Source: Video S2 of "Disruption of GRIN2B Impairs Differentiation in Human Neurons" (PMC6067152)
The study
The authors make forebrain NPCs and neurons from human induced pluripotent stem cells and test what GRIN2B and NMDA receptors do during neuronal differentiation, using gene-edited and patient-derived lines.

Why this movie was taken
To test cells at an early stage for functional NMDA receptors. It shows control (unmutated) cells five days into differentiation from NPCs (D5), in one greyscale panel. Cells are loaded with the calcium indicator Fluo4 (brighter when calcium rises). By the general methods, pictures were taken every 400 ms for up to 5 min, with vehicle added at picture 120 and NMDA (2 µM final) at picture 240; a printed 'NMDA' label is present in the last frame. The file has about 336 distinct frames, so it may not cover the full recording. No clock or scale bar is visible in the two frames checked.

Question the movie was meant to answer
Does Fluo4 fluorescence in these cells change when vehicle or NMDA is added, and if so, in which cells, when and for how long?

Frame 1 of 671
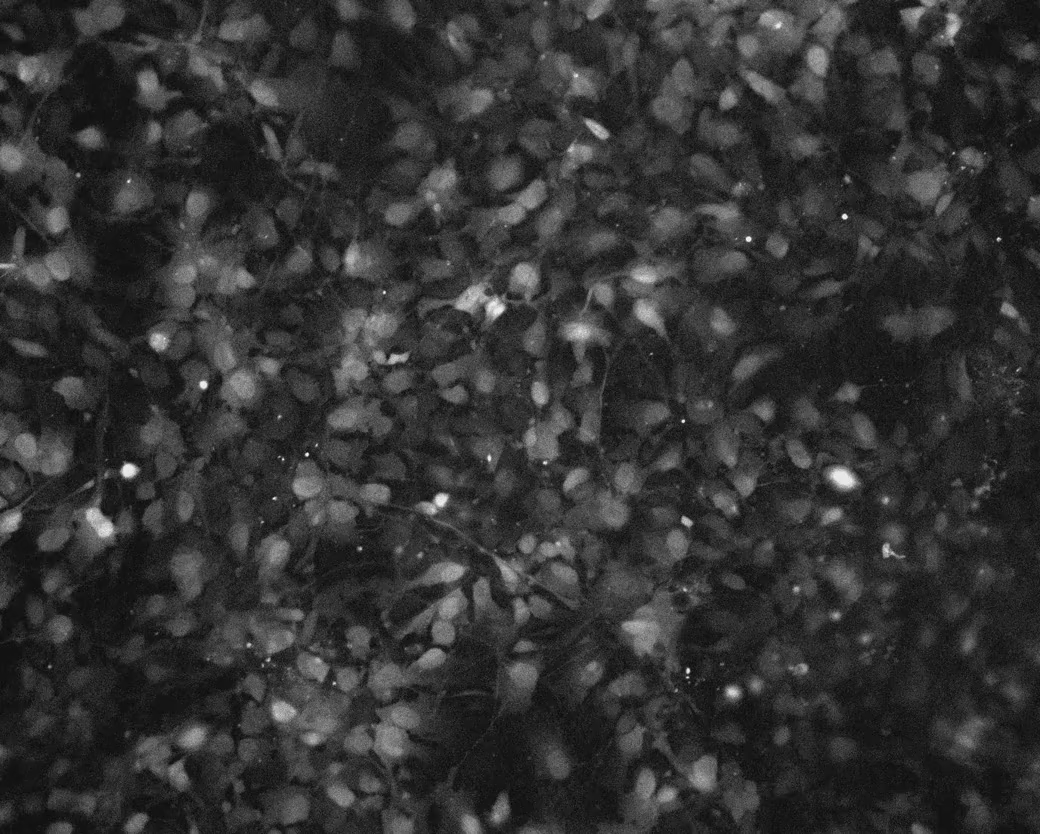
These are human forebrain cells about five days out of the progenitor state, a mixed population in which some are probably still progenitors and others young neurons. Many are compact, rounded or polygonal and packed together, while a few have tapered bodies with long, thin processes, including one bipolar cell near the centre of the culture, as expected of early neurites.

Such cells hold cytosolic calcium low by pumping it out or into the endoplasmic reticulum. NMDA receptors, tetramers of GluN1 with subunits such as GRIN2B-encoded GluN2B, open when glutamate or NMDA binds together with glycine or D-serine, and admit calcium if depolarization or low magnesium relieves their pore block. Adding NMDA asks whether receptors at this stage already work at the surface; vehicle controls for the disturbance of adding fluid.

At the start, most cell bodies carry a dim to moderate Fluo4 signal, consistent with a loaded culture near rest. Differences between cells cannot be read as calcium differences from one frame, because dye uptake and cell thickness also set Fluo4 brightness. The few very bright, compact bodies may be dying cells with high calcium, or heavily loaded ones; the small specks are probably debris. Activity can be judged only by each cell's change over time.

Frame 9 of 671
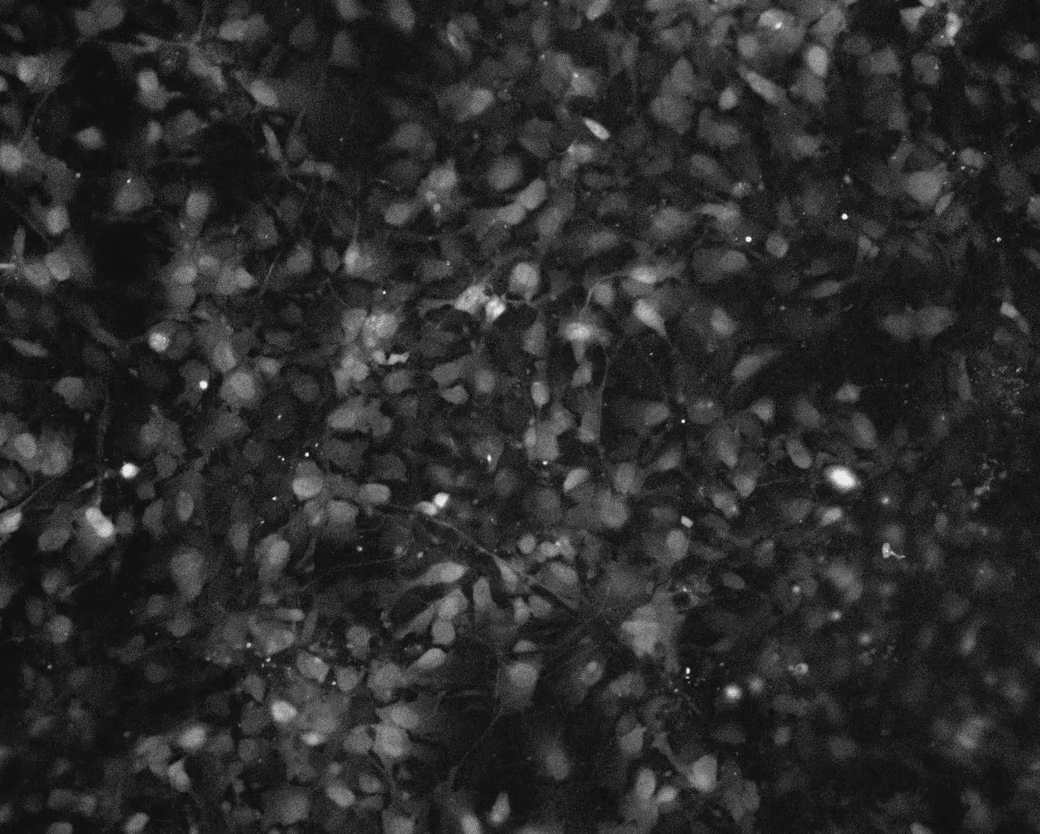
The cells are not all at rest even at the start: a few already move calcium, each on its own course. The central bipolar cell loses about a tenth of its Fluo4 signal, as expected if pumps and store uptake are clearing a rise that began before the recording. A cell left of and above the culture's centre climbs steadily by about a fifth, and a small cell just above the centre rises within about 2 s and starts to fall again. Such opposite changes in neighbouring cells cannot come from the lamp or from focus. Store release or brief channel opening could produce the rises.

Most other cell bodies keep the same brightness relative to their neighbours, and no rise spreads from cell to cell. The culture as a whole dims slightly, including the gaps between cells, which suggests early bleaching or falling background light rather than coordinated calcium removal.

At one picture per frame, this interval lasts about 3 s, a short sample of the baseline. The very bright, compact body right of centre holds steady, which fits a heavily loaded or dying cell better than one caught in a brief spike.

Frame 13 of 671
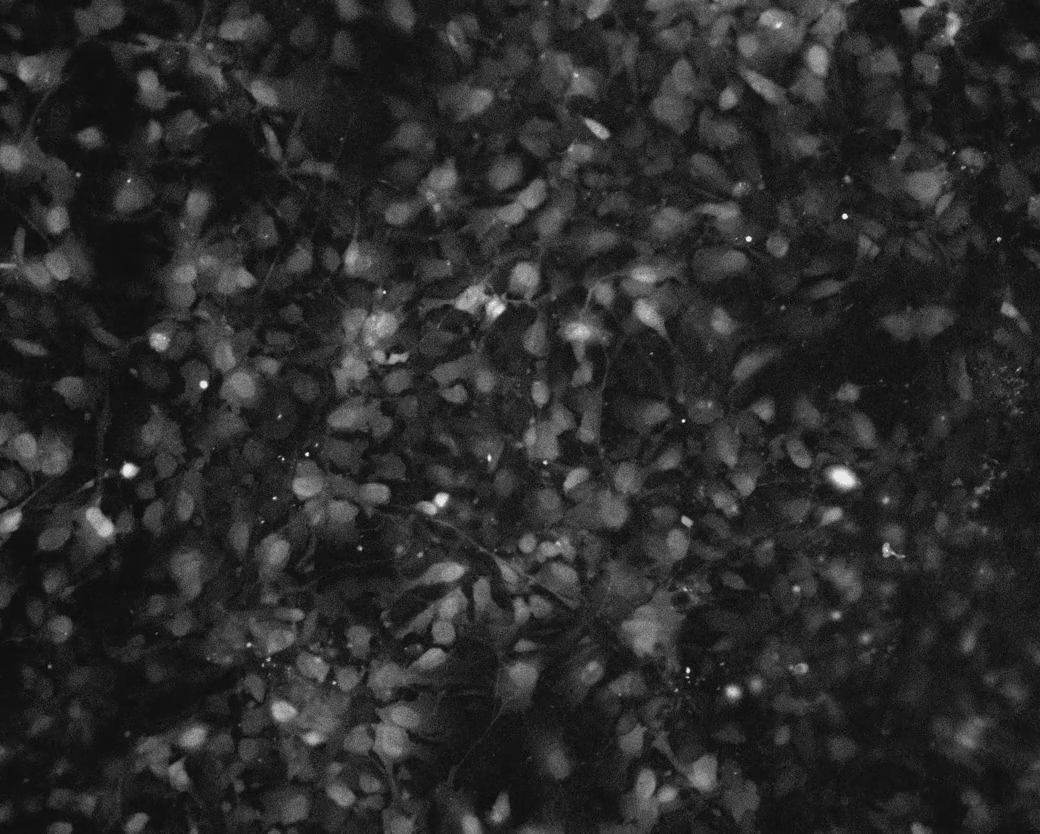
A few cells continue their own calcium changes while most stay steady. The cell left of and above the culture's centre keeps climbing, a small cell in the upper left about doubles its Fluo4 signal, and the central bipolar cell goes on clearing, having now lost about a fifth of its starting signal. No signal travels between adjoining cells, and tapered and compact cells are both among the quiet majority, whose calcium entry and release are probably balanced by pumping and uptake into stores.

The whole field dims for about one picture and recovers, in cells and gaps together, so that flicker does not report calcium handling.

This adds only 1.6 s of baseline. Spontaneous transients in young neurons can be many seconds or minutes apart, so a quiet cell here need not be inactive. It also says nothing yet about NMDA receptors, which could be present at the surface but closed for lack of agonist.

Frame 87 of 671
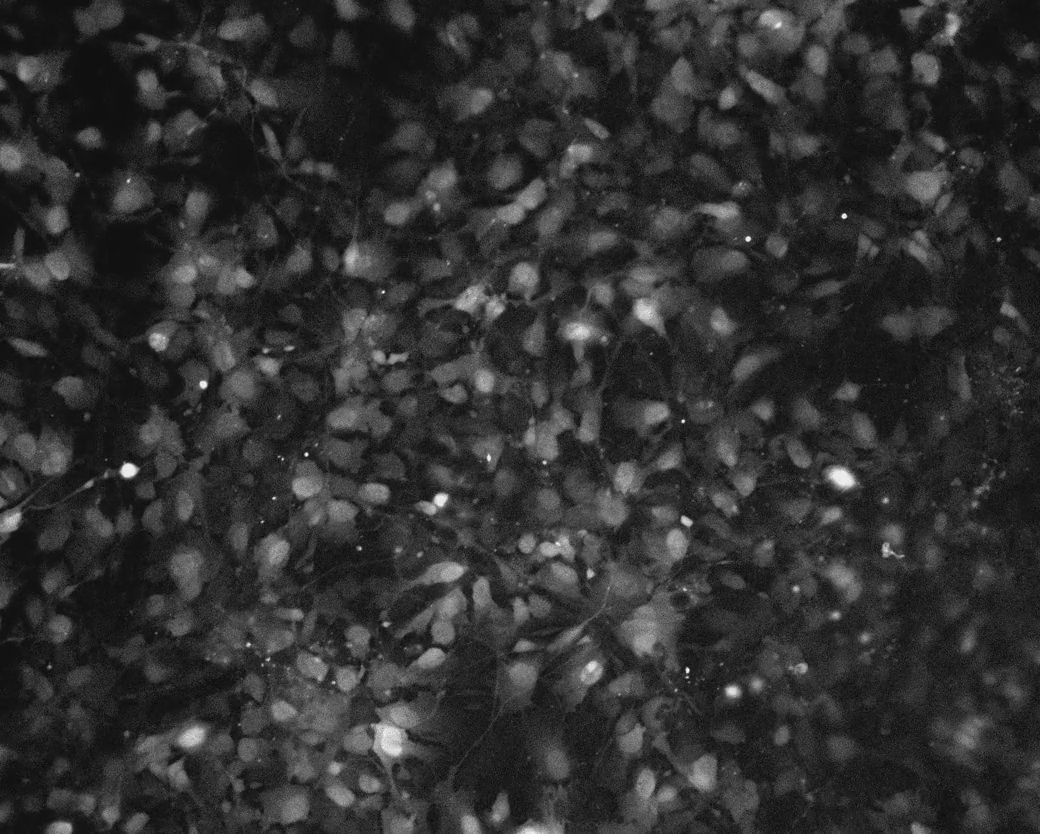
Individual cells raise and clear calcium on their own, without a culture-wide response. One polygonal cell with short processes brightens early and stays bright, while a rounder cell nearby rises more slowly, peaks and eases slightly. Beside it, a thin process and a spindle-shaped body become visible as their Fluo4 signal rises. Meanwhile the central bipolar cell and its processes fade, as does the two-lobed cell just below the very bright compact body on the left, and the cell left of and above the centre peaks after a few seconds and then clears over about 15 s. Steady neighbours argue against a focus or lamp change.

This spans about 30 s, before the planned vehicle addition. Changes lasting seconds to tens of seconds suggest release from the endoplasmic reticulum, slow entry through voltage-gated channels, or both, as in other immature neural cells. Endogenous glutamate acting on NMDA receptors remains possible. Any NMDA response must stand out from this asynchronous activity.

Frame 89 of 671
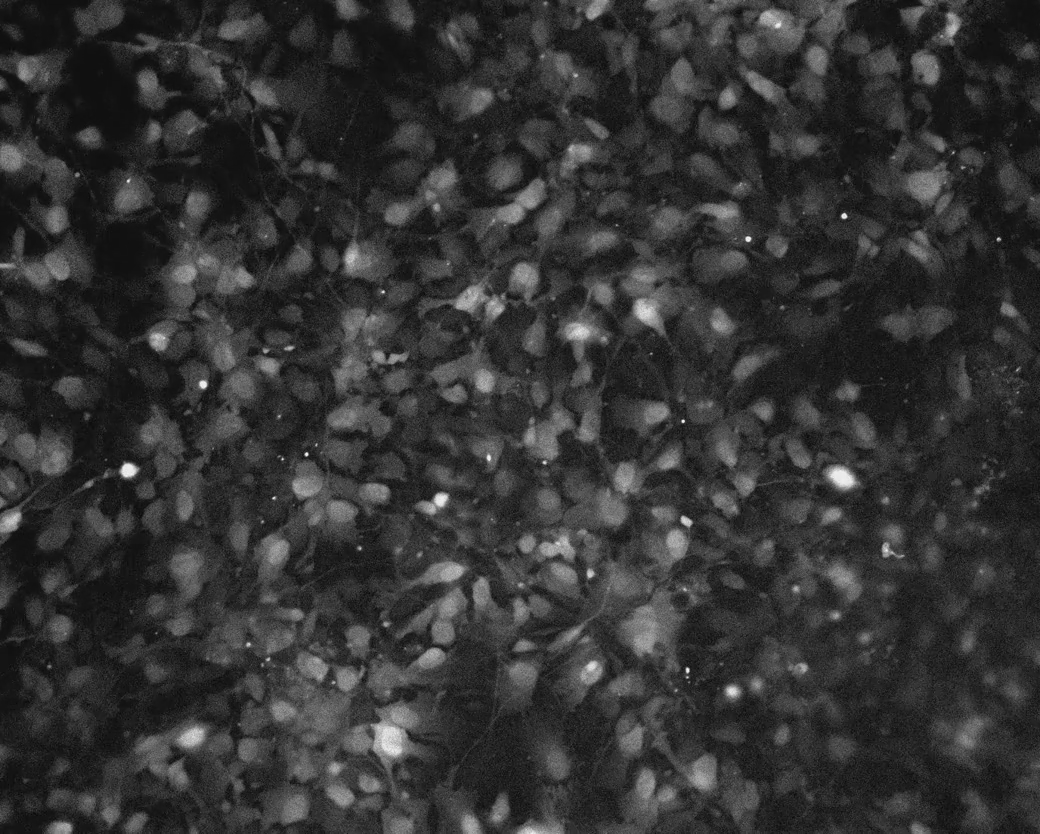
The cells show no shared calcium response over this interval, about 0.8 s. The polygonal cell and its rounded neighbour keep their raised Fluo4 signal, as expected if pumps and store uptake take seconds to clear calcium from a cell body. A few small cells scattered through the culture, one near the upper right, one near the upper left and one in the lower centre, each step up, which continues the asynchronous activity.

The culture also looks slightly brighter and grainier, in cells and gaps together, so that part does not report calcium. Cell outlines and debris keep their sharpness, which argues against a focal shift. The process joining a tapered cell at the left edge to the very bright compact body was already visible and does not change.

Nothing has been added yet, with the planned vehicle addition still well ahead, so these small steps count as spontaneous and say nothing about whether NMDA receptors work.

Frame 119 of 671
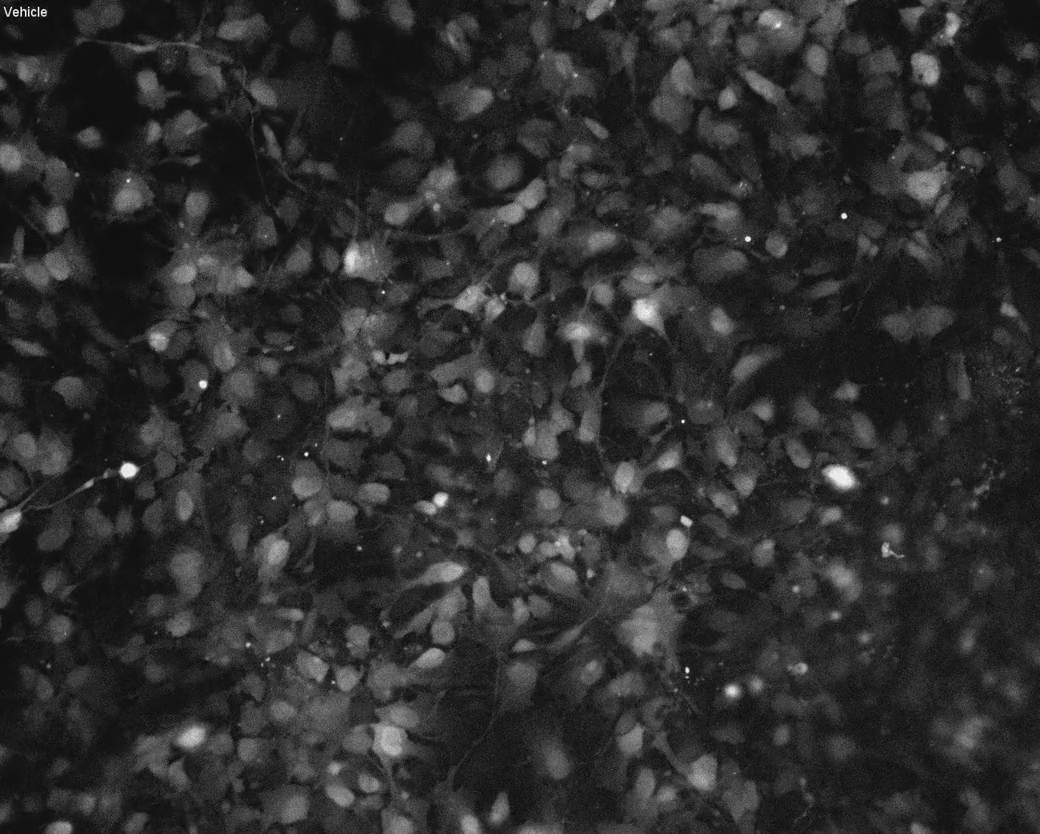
The young cells carry on their asynchronous calcium cycling as the vehicle test begins. The rounded cell that rose earlier loses about half its signal over some 12 s and its polygonal neighbour dims more slowly, probably as pumps and the endoplasmic reticulum take calcium back up. Meanwhile a polygonal cell left of and above the culture's centre, with a process pointing away from it, brightens strongly, and the tapered cell with a trailing process above the centre, already bright, gains a further tenth. Most of their neighbours change little, so each cell seems to follow its own course.

The "Vehicle" label has just appeared, but these rises began before it, so added fluid need not explain them; whether vehicle itself does anything cannot be judged yet.

The label arrives almost exactly at the planned picture 120, so one frame corresponds to one picture of about 0.4 s and this interval lasts about 12 s.

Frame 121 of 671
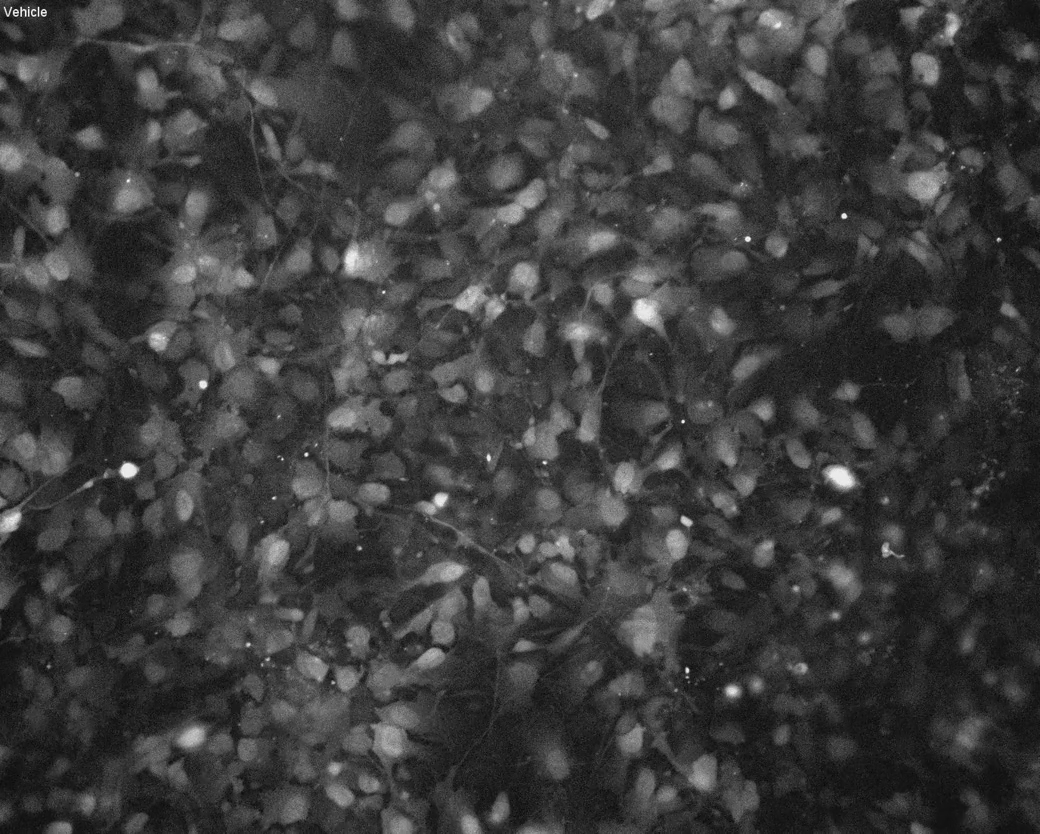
A few young neurons raise calcium in the first moments of the vehicle test, within about 0.8 s. A tapered cell well above the culture's centre, dim until now, about doubles its Fluo4 signal together with its long process. A small cell to the left of centre gains about half, and several thin neurites light up, including the one running obliquely across the lower centre past the bipolar cell. The bright tapered cell nearer the centre and most other bodies hold their signal.

Vehicle carries no added agonist, so NMDA receptors have no new reason to open. The coincidence with the addition suggests a response to fluid movement, for example through mechanically sensitive channels or ATP released by disturbed neighbours, although spontaneous onsets cannot be excluded cell by cell.

The gaps between cells brighten too, unevenly across the field, so the addition also brings background light. Cell outlines and debris stay equally sharp and other neurites do not change, so refocusing is an unlikely cause of the selective brightening. These processes show that some day-5 cells have already extended neurites well beyond their own bodies.

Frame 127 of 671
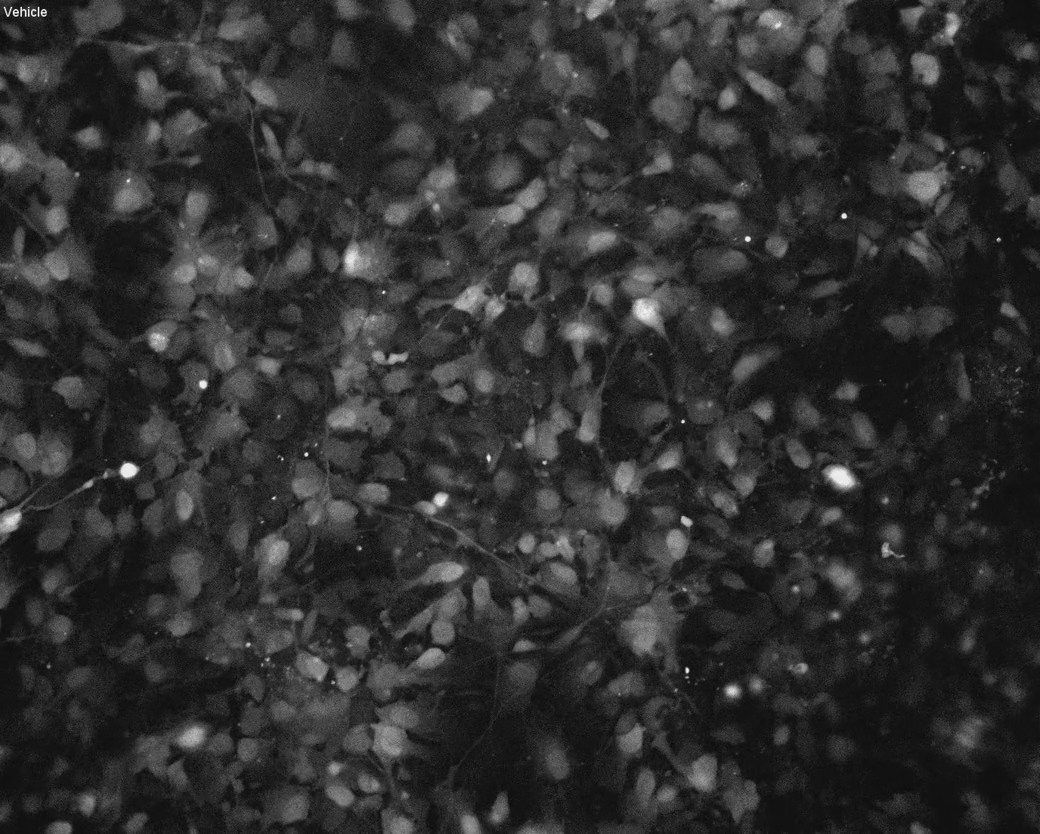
The selective response that began with the vehicle addition continues in a few cells, about 3 s after the label. The tapered cell well above the centre and its process brighten a little further, and the oblique neurite stays lit. A slender spindle-shaped cell near the left edge, standing across the process of the very bright compact body, begins to appear as its Fluo4 signal rises. The already bright tapered cell nearer the centre keeps nearly the same signal, and no wave passes between cells. Sustained signals over seconds fit continuing calcium entry or slow clearance.

The glow between cells fades, with a milder dimming of many bodies, so the background light brought by the addition is disappearing. Fine neurites stay visible meanwhile, including one arching down beside the tapered cell. Because bodies and debris stay as sharp as before, calcium inside these neurites explains this better than a change of focus.

Most cells still show no response to vehicle, so it acts on a small minority or merely coincides with their spontaneous activity.

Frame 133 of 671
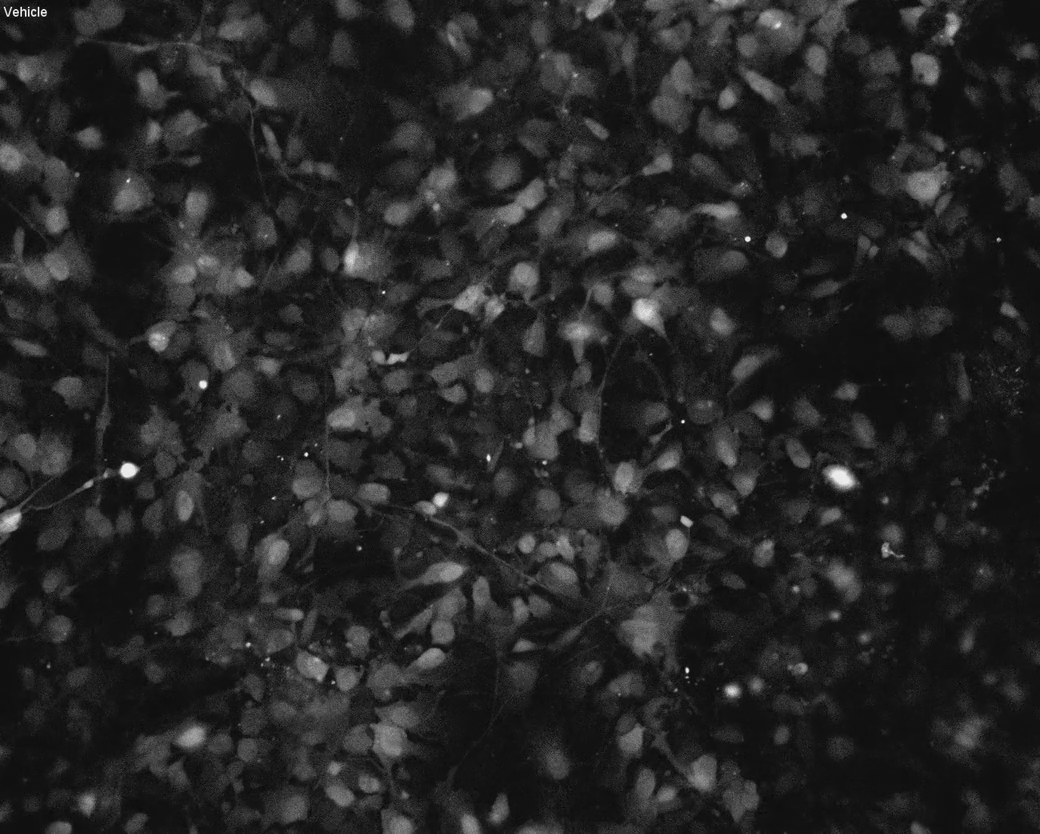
Most of the young cells still show no calcium response to vehicle about 5–6 s after its label appeared, but two more cells have now risen. The spindle-shaped cell near the left edge, beside the very bright compact body, becomes clear along with its long processes over about 3 s. An elongated cell right of and above the bright tapered cell brightens by about half within 1–2 s. Both rise while their neighbours and the gaps between cells dim, so added background light cannot explain them, and unchanged sharpness of bodies and debris argues against refocusing.

Calcium entry through voltage-gated channels or release from stores could do this, as in the earlier spontaneous rises. With no NMDA added, fluid movement is a possible trigger, since these follow other rises at the moment of addition, but two scattered cells fit ongoing asynchronous activity as well. In the spindle cell, the body and both processes light up together, as expected when depolarization or store release engages the whole of a small neuron.

The tapered cell remains bright, so its calcium is probably still being cleared slowly or replenished.

